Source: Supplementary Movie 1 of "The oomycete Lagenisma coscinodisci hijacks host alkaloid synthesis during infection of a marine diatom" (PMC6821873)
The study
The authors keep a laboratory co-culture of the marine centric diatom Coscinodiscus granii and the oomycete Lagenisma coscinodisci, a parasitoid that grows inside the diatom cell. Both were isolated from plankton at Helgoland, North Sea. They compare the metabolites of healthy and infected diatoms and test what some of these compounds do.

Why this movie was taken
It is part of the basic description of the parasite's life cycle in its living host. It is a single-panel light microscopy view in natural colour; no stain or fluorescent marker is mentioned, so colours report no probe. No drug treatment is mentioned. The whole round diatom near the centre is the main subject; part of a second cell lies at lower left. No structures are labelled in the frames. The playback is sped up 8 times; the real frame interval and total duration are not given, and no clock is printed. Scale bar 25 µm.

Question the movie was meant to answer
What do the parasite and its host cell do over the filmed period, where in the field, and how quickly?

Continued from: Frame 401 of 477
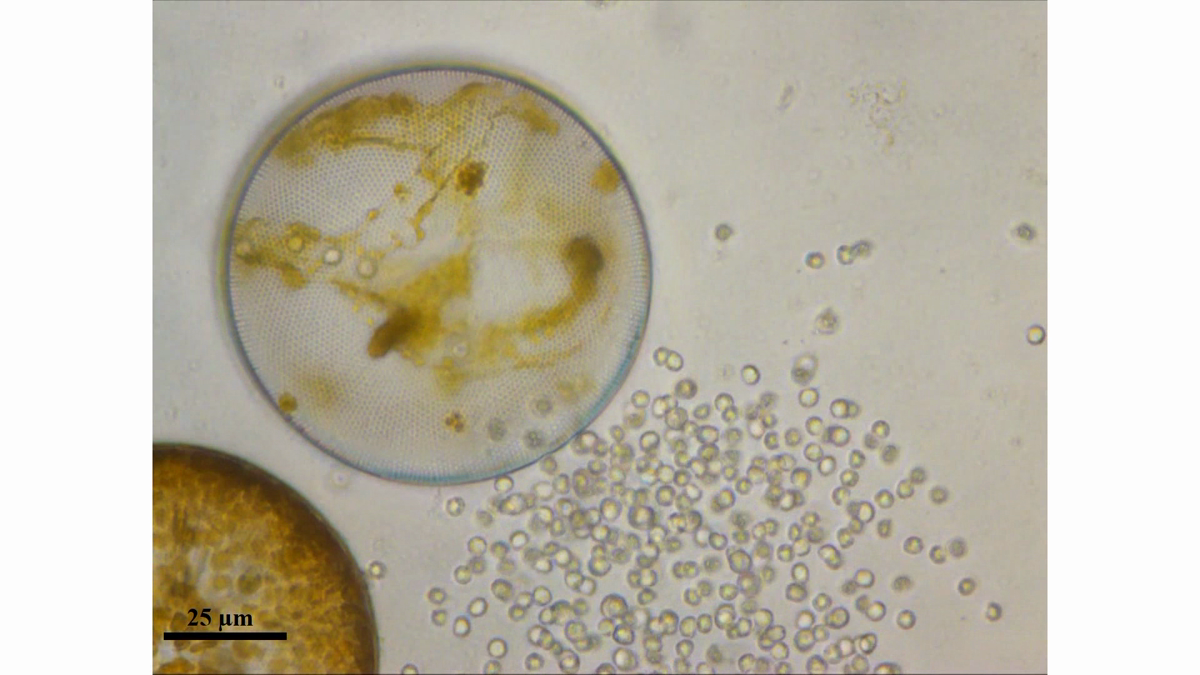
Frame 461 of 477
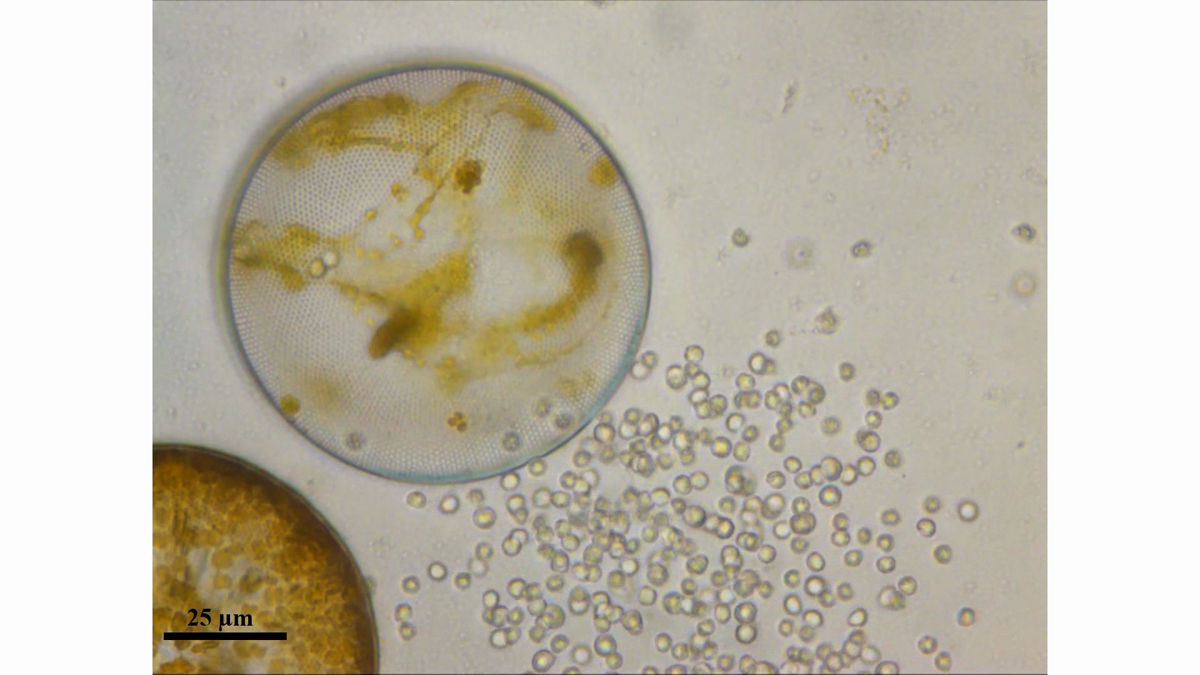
The parasite's released spores now form a mixing swarm that sheds occasional swimmers. They change neighbours faster than in the similarly averaged frames 228–270, so they seem more active, yet the visible swarm widens only from about 115 to 118 µm. The doubled outlines seen to about frame 451 are averaged successive positions. Beyond the swarm, one spore moves roughly 35 µm outward between frames 411 and 451 and is gone by 461, the longest track so far. Two other outlying bodies barely move, so self-propulsion fits better than bulk flow. Flagella remain unresolved, and most spores stay in the crowd, perhaps maturing or held in mucilage.

Inside the host, the remote lobe drops from about four sharp spores to two while the shell stays in focus. One fades as it moves inward along the strand by about frame 420, so slow drainage probably continues. The bodies near the exit shift slowly under the shell and are probably released spores. The sac lies at another depth, so its final emptying can't be followed.

The spore beside the healthy diatom's rim has moved off, and the nearest clear spores stand several micrometres away, so that visit was transient. The small body on the rim keeps its place, with no germ tube visible, and the diatom keeps its dense plastids.

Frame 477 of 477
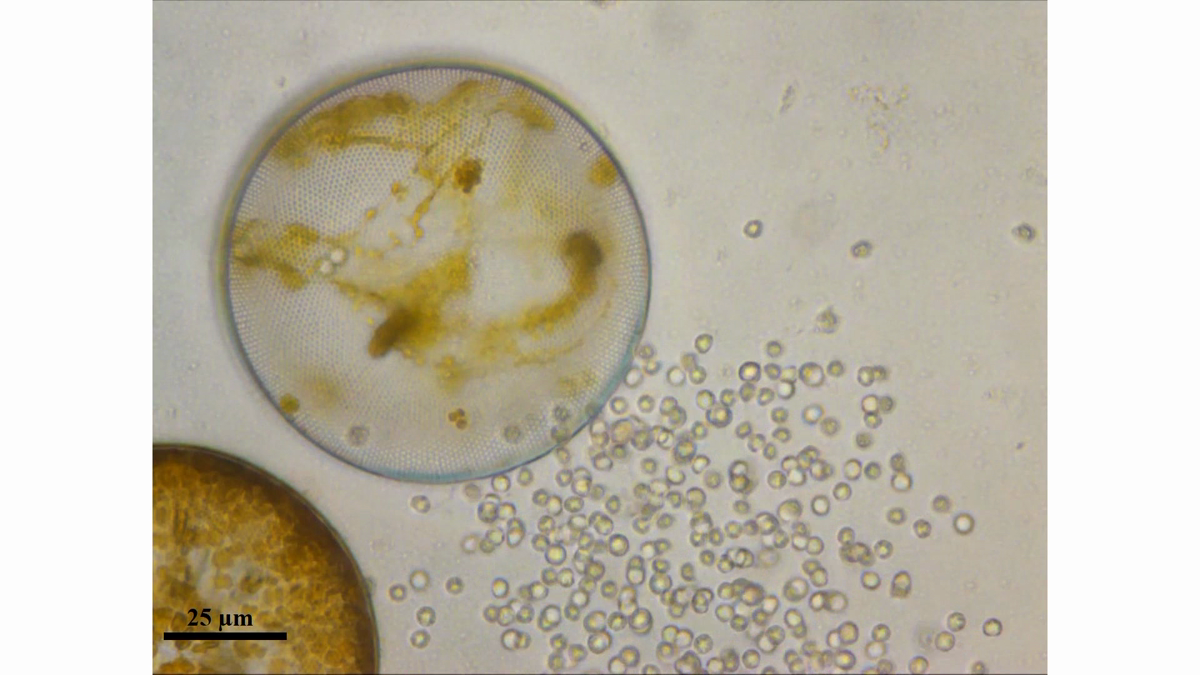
At least one released spore is now clearly swimming. An outlier beyond the host's flank goes about 10 µm back toward the swarm by frame 469, then turns and loops round to finish only about 3 µm from its start, after a path of roughly 25–30 µm. A second outlier fades steadily while its neighbours stay sharp, so it is leaving the focal depth. Two outlying bodies nearby hold their positions, and bulk flow is unlikely to send one spore round such a loop. Flagella are therefore probably active, though unresolved. In other oomycetes, zoospores often swim in curves near surfaces. Net displacement, which I relied on earlier, can therefore understate motility, and some "jostling" in the crowd may be confined swimming.

The swarm still barely spreads, from about 118 to 124 µm, so most spores have not dispersed when the movie ends. Two spores remain side by side in the remote lobe, so discharge ends nearly but not fully complete. The bodies shifting near the exit are probably released spores beneath the shell. The dead host keeps its shell and plastid remains. The neighbouring diatom keeps its plastids and the small body on its rim, but no newly released spore is visibly attached.

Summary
*Lagenisma* converts the diatom's contents into spores inside a branched, connected sporangium, then releases them through one tube at the host margin. At frame 1 the host is already almost certainly dead, with collapsed plastids and packed spore lobes. The tube opens between frames 14 and 15, and by frame 49 a plume longer than 50 µm is outside. Spores squeeze through nearly singly, while remote lobes refill the exit chamber. By frame 169 that chamber holds about a dozen spores, about four to six at 313–346, and one at 394. Its wall keeps its shape, clearest at frame 378, as stragglers leave and are replaced one at a time.

Released spores first stay clumped, jostling individually whenever they are in focus. Some separate by 299–325, the crowd mixes faster by 409–477, and one swims a looping path by 477. More than 200 form a swarm about 124 µm across, cut off by the field edge. Early pressure followed by weak flagellar motility is probable, but neither pressure nor flagella are seen. The neighbouring diatom keeps its plastids. A spore-sized body sits on its rim from at least frames 80–96, and released spores visit that spot twice.

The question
The movie answers this partly. It clearly shows where the parasite leaves: one tube at the host margin nearest the swarm (frames 1–49). It also shows the order of events: abrupt opening, bulk discharge mostly before frame 169, then a trickle (313–395) and slow, uneven dispersal (401–477). Two spores remain in a remote lobe at the end, so emptying is nearly but not fully complete. The host stays an intact shell with plastid remains throughout; its infection and death happened before filming. Real durations and speeds cannot be given, because the frame interval is unknown, and focus changes prevent a steady discharge count.

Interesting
1. Spores become strongly mobile only well after release, and unevenly. They may finish maturing outside or be held by mucilage. I am moderately confident of the late rise in activity, which compares frames averaged in the same way (228–270 and 409–451), but not of its cause. High-speed imaging with flagellar labelling, plus India ink to reveal mucilage, would test this.

2. The exit chamber empties without collapsing (frames 172–177, 325, 378), and its last spores move independently (332–339). Discharge may switch from pressure to motility, with water replacing the lost volume. In an oomycete of *Pseudo-nitzschia*, the sporangium lays down a rigid wall and spores already swim inside it (PMC6286980). The stable wall is well supported; the switch is moderately so. Changing external osmolarity during early or late discharge, inhibiting flagella and tracking tracer beads could separate the two.

3. A released spore crosses about 15 µm to the healthy diatom, retreats briefly, then lies against its rim around frames 298–305; it is gone by 401. Another sits beside the same spot at 400–408 and later leaves. Both visits are close to the body already fixed there, possibly an earlier cyst. The visits are clear; attraction, to the diatom or to that body, is a guess from two cases. Comparing spore tracks around diatoms with and without attached cysts, and around inert beads, would test it.

